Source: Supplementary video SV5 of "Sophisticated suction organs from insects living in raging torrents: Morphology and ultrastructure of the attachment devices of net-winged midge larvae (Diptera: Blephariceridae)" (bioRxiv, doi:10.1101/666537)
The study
The authors describe the structure and live movements of the six ventral suction organs that Liponeura larvae use to hold onto rocks in fast alpine streams, using electron microscopy, confocal microscopy, X-ray tomography and live contact imaging.

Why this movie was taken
It is part of the description of the V-notch, a V-shaped cut in the anterior edge of each suction disc whose role was debated. A live, wild-collected L. cinerascens larva sits on a glass coverslip in a little water, and the disc is seen through the glass. No stain or fluorescent marker is used. The method is interference reflection microscopy in green light (546 nm): black means very close contact with the glass, white slightly further away, grey further still. The disc surface carries tiny hair-like projections (microtrichia), whose tips can appear as small dots where they touch. Single panel, greyscale; scale bar 50 µm. Frame interval and orientation are not given.

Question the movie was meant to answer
Does the V-notch move in a living larva, and if so, how do its edges and the surrounding contact with the glass change?

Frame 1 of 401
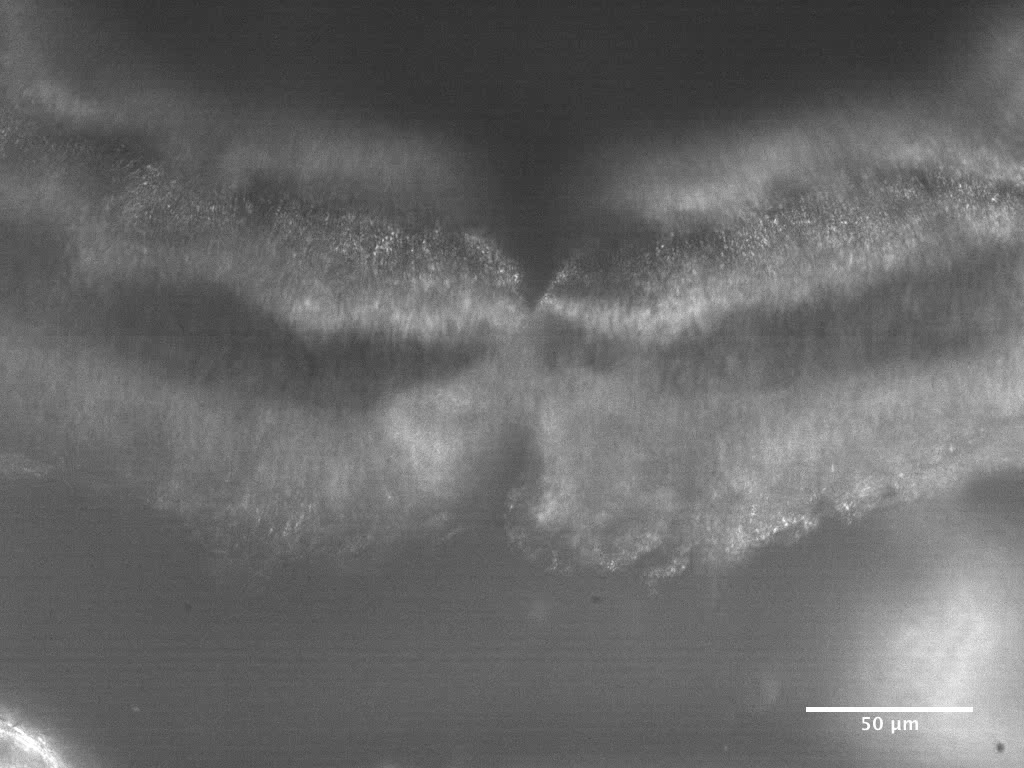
The larva holds onto rock with suction discs, each a flexible cuticular disc that seals against the surface while muscles raise a central piston and lower the pressure beneath it. Dense microtrichia on the disc face touch the substrate and probably help resist sliding. The V-notch interrupts this disc at its anterior edge. It could be a passive fold that helps the disc fit uneven rock, or a muscle-driven valve that lets water in and releases suction. Movement of its edges in a living larva, and the contact changes that follow, would help tell these apart.

At the start, the two flanks of the disc meet at the midline, joined by a narrow seam that widens into a small cleft at the ragged border, so the notch looks mostly closed. This border is probably the outer fringe layer, which in a related blepharicerid lies outside the sealing rim (PMC8565926). On both flanks, microtrichial tips appear as dots in a curved band converging on the midline; sharp dots mark tips near the focal plane, not necessarily tips touching glass. Little is truly black, so close contact seems limited here. The smooth dark wedge between the flanks shows no tips and may be space beneath the disc. A single frame cannot show whether the notch is being held shut or is at rest.

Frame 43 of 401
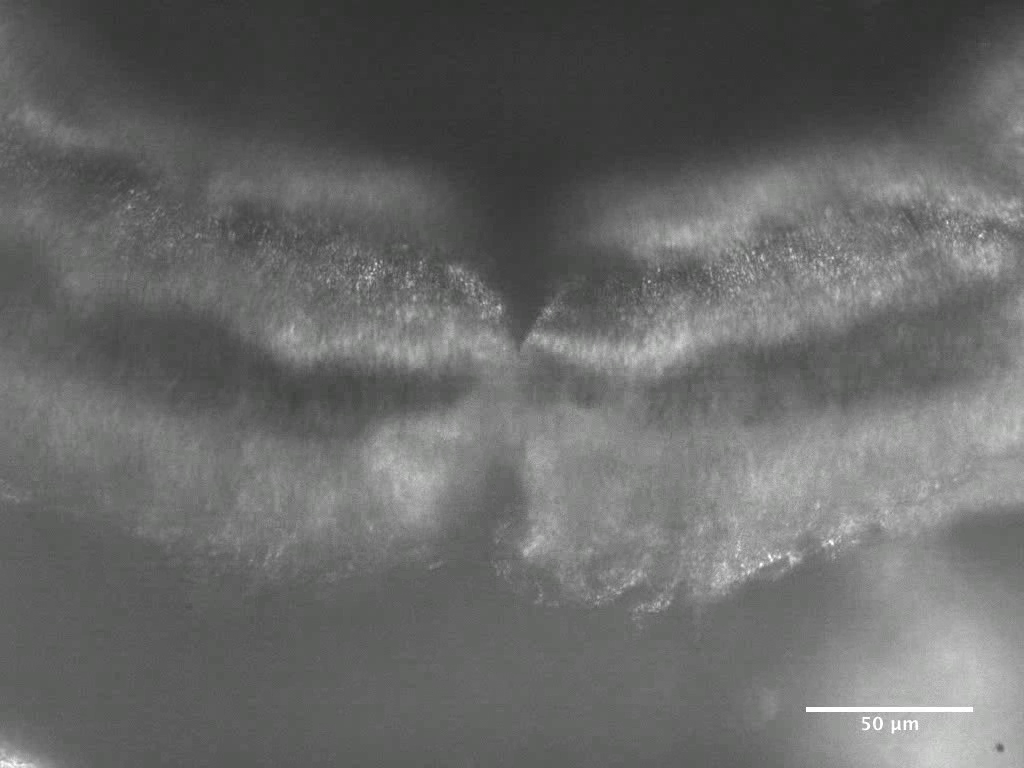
The V-notch stays closed between brief, small twitches while the disc shifts almost as one piece. From about frame 29 the notch apex parts by a few micrometres for a single frame and shuts again, most clearly at frames 34, 38 and 42, with the brighter-fringed flank moving more. The flanks return to the same seam each time, so these are tremors of the notch edges rather than an opening. Small muscle twitches could cause them, as could pulses of body fluid or pressure acting on compliant cuticle.

The notch apex, tip-bearing bands and fringe travel together by about 9–10 µm toward the fringe. Debris beyond the fringe, probably on the coverslip, moves the same way by about 4 µm near the start and then stays put. Less than half the shift is therefore movement of the stage or coverslip, and the remaining 6 µm or so, with about 5 µm sideways, is probably the larva moving its disc over the glass. The bands largely keep their pattern, so the disc's spacing from the glass hardly changed.

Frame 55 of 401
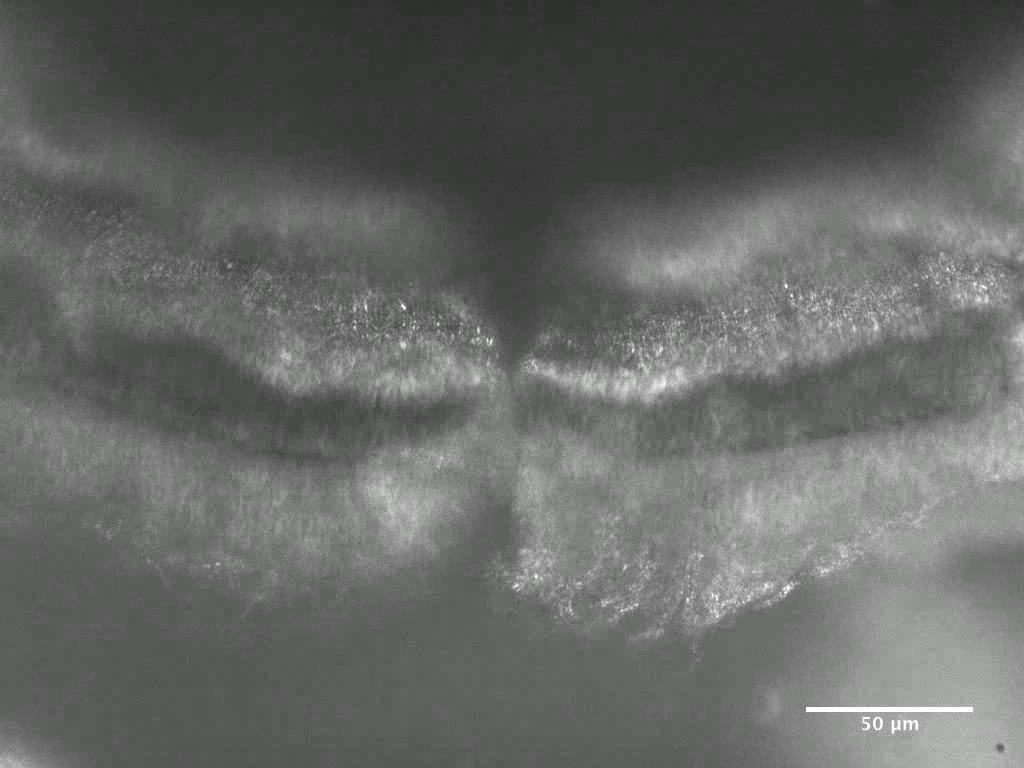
The larva carries its disc another 8–9 µm toward the fringe while the V-notch stays shut apart from more one-frame twitches, the clearest at frame 53. The debris beyond the fringe stays in place, so this is the disc moving over the glass rather than stage drift. The flanks show no sustained parting along the seam, so the valve idea gains no support yet.

More microtrichial tips now stand out as sharp dots, on the inner bands and especially along the brighter fringe beside the cleft, and the band of sharp tips shifts rimward relative to the notch apex. The debris sharpens over the same frames, so a change of focus toward the glass explains most of this. It does not show the disc settling. It does suggest that the disc face slopes, with different microtrichia lying at different heights above the glass and the parts nearer the fringe lying lower.

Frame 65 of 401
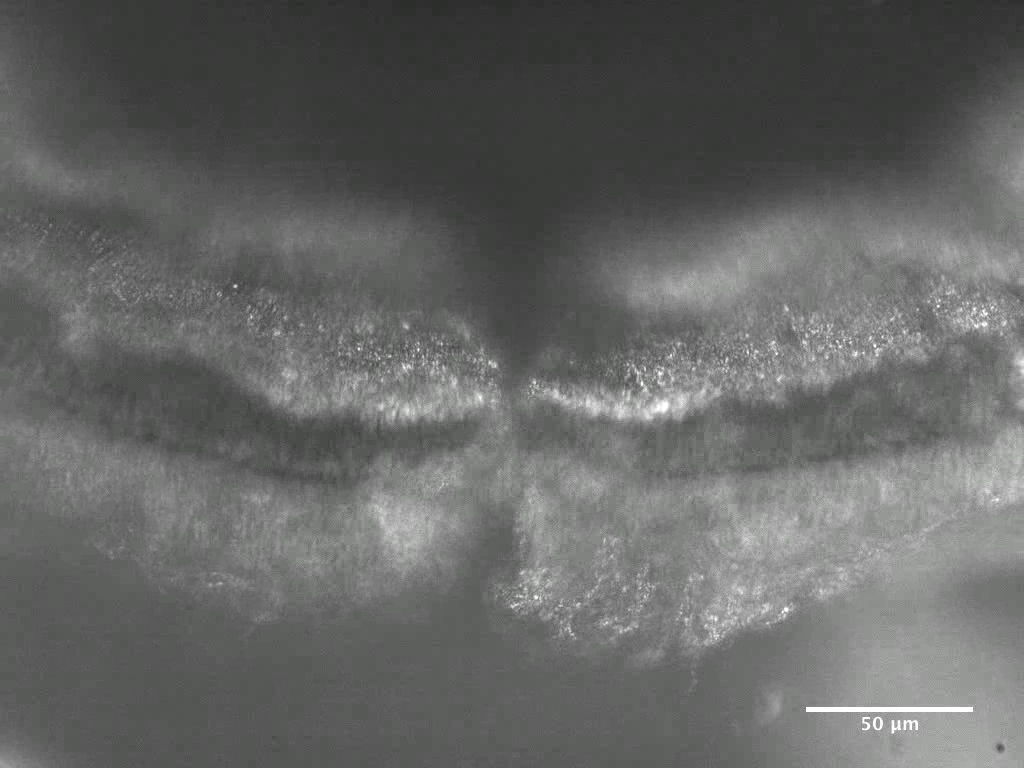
The larva keeps sliding its disc toward the fringe, and the V-notch still shows no sustained opening. The notch apex, tip-bearing bands and fringe all advance by about 6–7 µm, so the two flanks are carried together. The debris beyond the fringe stays put, which means the disc is moving over the glass.

Along the seam the flanks part by 1–2 µm and close again at frames 57, 60 and 64, continuing the twitches seen before at an interval of about three or four frames. They end about as close as they began. This repetition makes a single accidental tug less likely: rhythmic muscle twitches or pulses of body fluid could flex the edges, although rhythmic disturbance of the water is not excluded. The contact bands keep their pattern and little looks truly black, so the disc is probably sliding with weak suction.

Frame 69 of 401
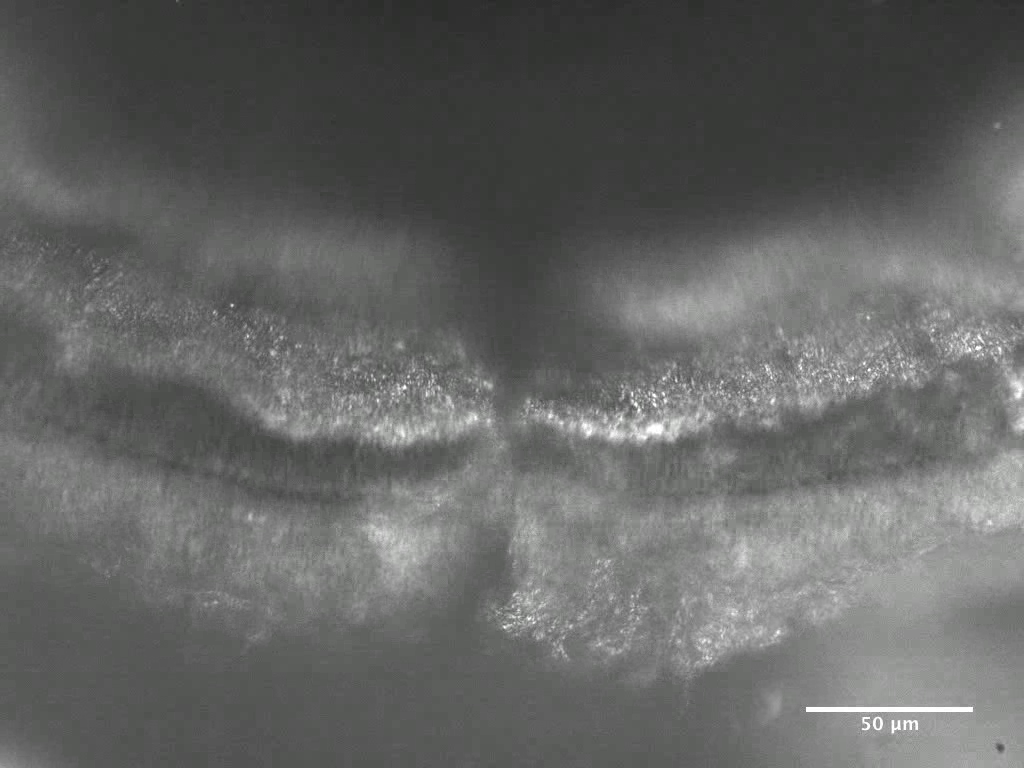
The larva is still carrying the disc across the glass with its V-notch effectively closed, and the slide has sped up. The notch apex, microtrichial bands and fringe advance together by roughly 6–7 µm in four frames, about the distance that took ten frames before. Debris beyond the fringe again stays put, so body movement is probably pulling a weakly attached disc. The flanks part by a few micrometres midway and come back together, repeating the earlier twitches rather than opening the notch.

The outer edge may be lifting. On the flank with the brighter fringe, tips along the outer part of the fringe become fewer and duller and its outline softens, while tips in the inner band and beside the notch stay crisp. The debris is as sharp as before, so refocusing is an unlikely cause. The fringe is probably tilting slightly as the disc is dragged.

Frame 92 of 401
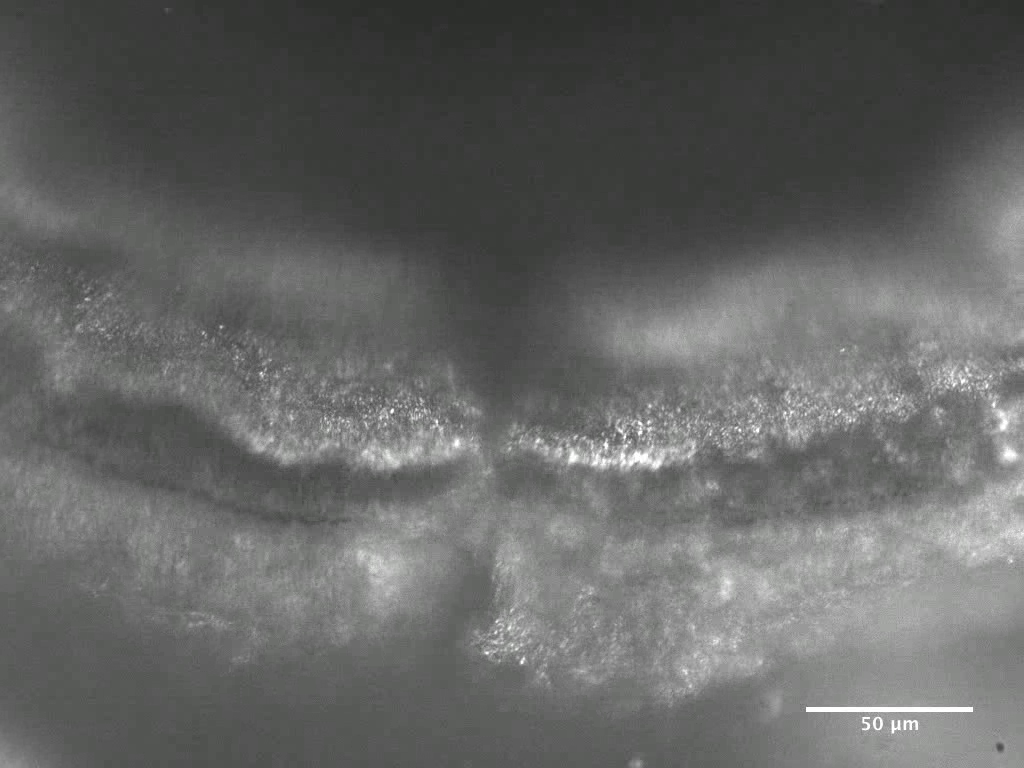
The larva drags the disc in steps rather than steadily. The disc creeps a few micrometres at first and nearly stalls, then shifts about 4 µm rimward in the last few frames, with a smaller sideways slip. The quicker slide noted before was therefore a burst, not sustained acceleration. Weak contacts that hold and then give way under body movement would explain this, although intermittent muscle pulls could too.

Before and during the last step, the V-notch keeps twitching: it parts by about 1–2 µm and closes again several times, near frames 71, 77, 80, 84 and 89. The flank with the brighter fringe does most of the moving while the other edge stays nearly in place, so the flanks can move partly independently. The cause could be muscle or passive flexing of the cuticle. No sustained opening follows.

At the end, that flank's fringe tips dull away from the cleft and its dark band turns paler and more mottled. Debris beyond the fringe keeps the same blur, so this is probably uneven lifting off the glass rather than a focus change.

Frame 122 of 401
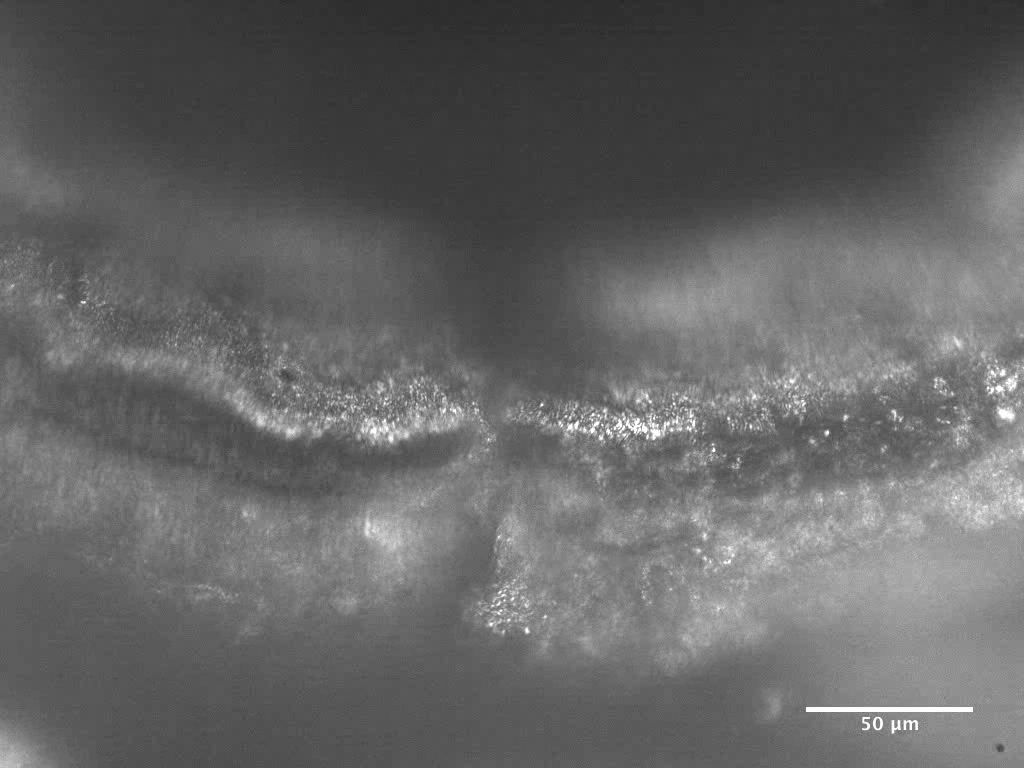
The larva now pulls the disc back, so the movement looks more like rocking than the one-way drag I proposed earlier. The disc first advances about 9 µm rimward, pauses from about frame 100 to 108, then retreats by roughly 18 µm, ending about 9 µm behind its starting position. Debris beyond the fringe stays put and equally blurred throughout.

During the advance the disc probably lifts slightly off the glass. From frame 93 the zone of sharp tips shifts rimward on both flanks: the inner band of the brighter-fringed flank shrinks to a patch beside the notch, its protruding fringe blurs and a scalloped margin inside it sharpens, while the outer tips of the opposite flank come into view. As the disc retreats much of this reverses, although the scalloped margin stays sharp. With focus unchanged, the disc itself must have changed height or tilt.

The tip-bearing edges at the notch look farther apart near the furthest advance, but the flanks keep their spacing to within about a micrometre. Different tips, farther from the midline, are simply in view. The repeated twitches also stop from about frame 93, so tension or pressure on the notch may have changed.

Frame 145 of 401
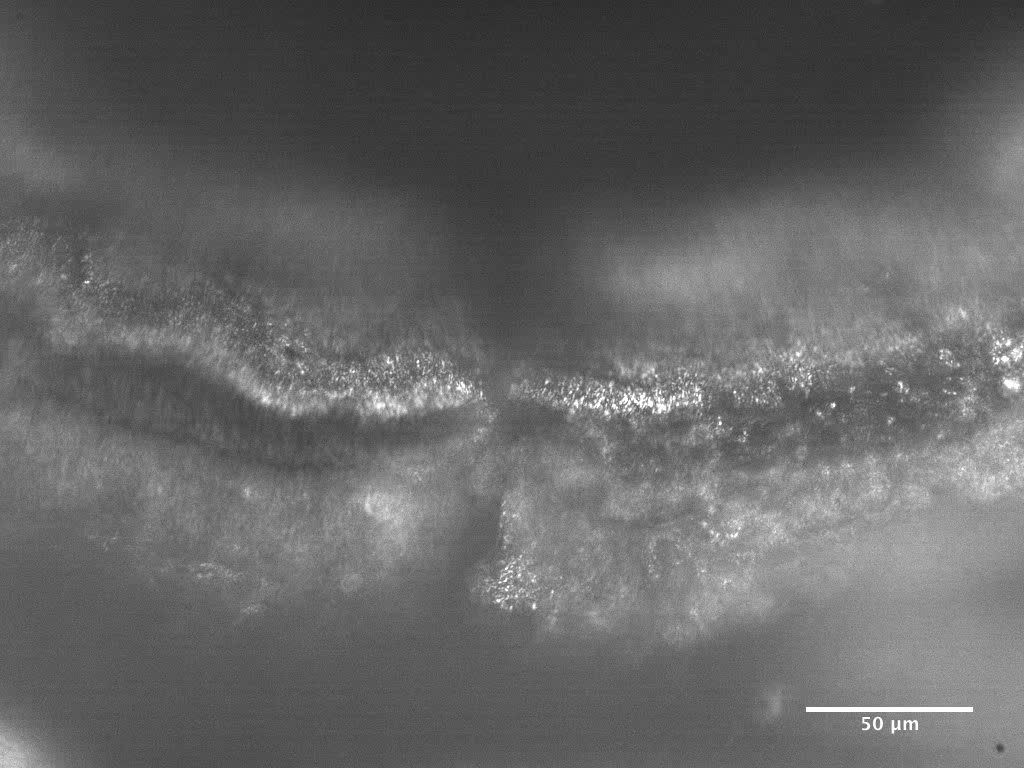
The larva keeps drawing the disc back, away from its fringe, and the V-notch rides along without opening. The microtrichial bands and the fringe tips beside the cleft retreat together by about 7 µm, mostly early on. They then nearly stall before a last step of about 2 µm. Debris beyond the fringe again stays put, so the reversal seen earlier has become a sustained pull in small steps. Contacts that hold and then slip could produce this, as could intermittent muscle pulls.

On the flank with the brighter fringe, the inner tip band and the fringe tips beside the notch stay numerous and sharp at unchanged focus, so the disc's height probably changes little during the pull. The spacing of the flanks is steady to a fraction of a micrometre, much quieter than during the earlier twitching, apart from a slight parting as the interval ends. Moving the disc is therefore not enough by itself to spread the notch, and the twitches were not a simple result of dragging.

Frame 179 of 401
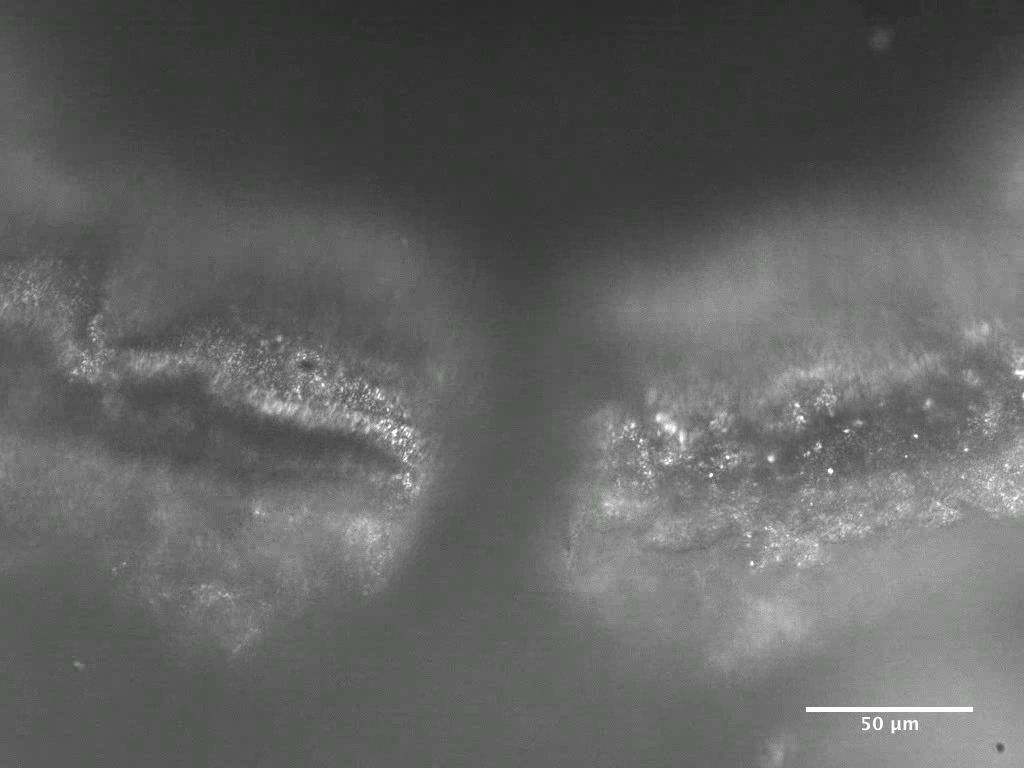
The larva now spreads the V-notch wide open, the first large and sustained opening in this movie. Brief partings near frames 148 and 151 come first, while the whole disc swings about 12 µm toward the brighter-fringed flank and back about 9 µm from the fringe. Then the flanks separate: the brighter-fringed one leads, and the opposite one reverses and pulls back fast. The gap between the tip-bearing edges grows to about 50 µm, mostly by frame 172, and a clear channel crosses the disc border.

Late on, debris on the glass drifts rimward by about 15 µm and the disc drifts with it, so that shift is probably the stage. It cannot send the flanks in opposite directions. On the brighter-fringed flank the corner beside the notch loses its sharp tips and the inner band breaks into patches, while focus stays the same, so that corner probably lifts. On the other flank, tips bend around the notch edge, as if it twists or rolls.

This fits muscle pulling a valve open, although neither muscle nor flow is visible. In a related species, paired apodemes mediate muscle-driven notch opening for rapid detachment (PMC8565926); in another, dyed water enters through the notch as the sucker detaches (PMC7286893).

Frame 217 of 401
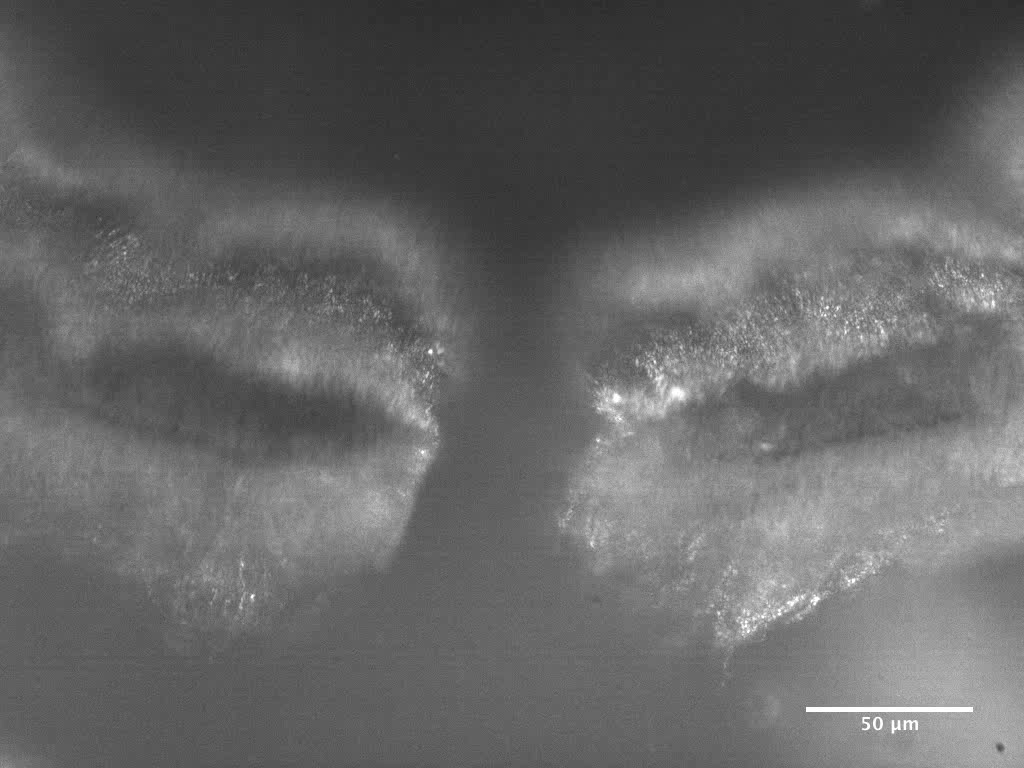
The larva holds the V-notch open while the flanks change their height over the glass. The gap narrows only slightly, from about 50 to 45–48 µm, so this is a sustained state rather than a brief twitch. That fits continued muscle pull against elastic cuticle, although a disc that has lost suction might also simply stay spread.

Between about frames 190 and 200, with focus steady, the patchy inner tips of the brighter-fringed flank gather into a continuous band that lies farther inward, the outer part of its fringe sharpens and its scalloped margin fades. The opposite flank's tips grow duller over the same frames. The brighter-fringed flank is therefore probably settling or tilting back toward the glass while the notch stays open, so such resettling does not require closure.

In the last few frames the sharp bands on both flanks jump inward. Debris on the glass shifts the same way by at least 10 µm, as the disc does, and its blur grows. This final jump is therefore mainly stage movement and refocusing away from the glass, not a new change in the flanks.

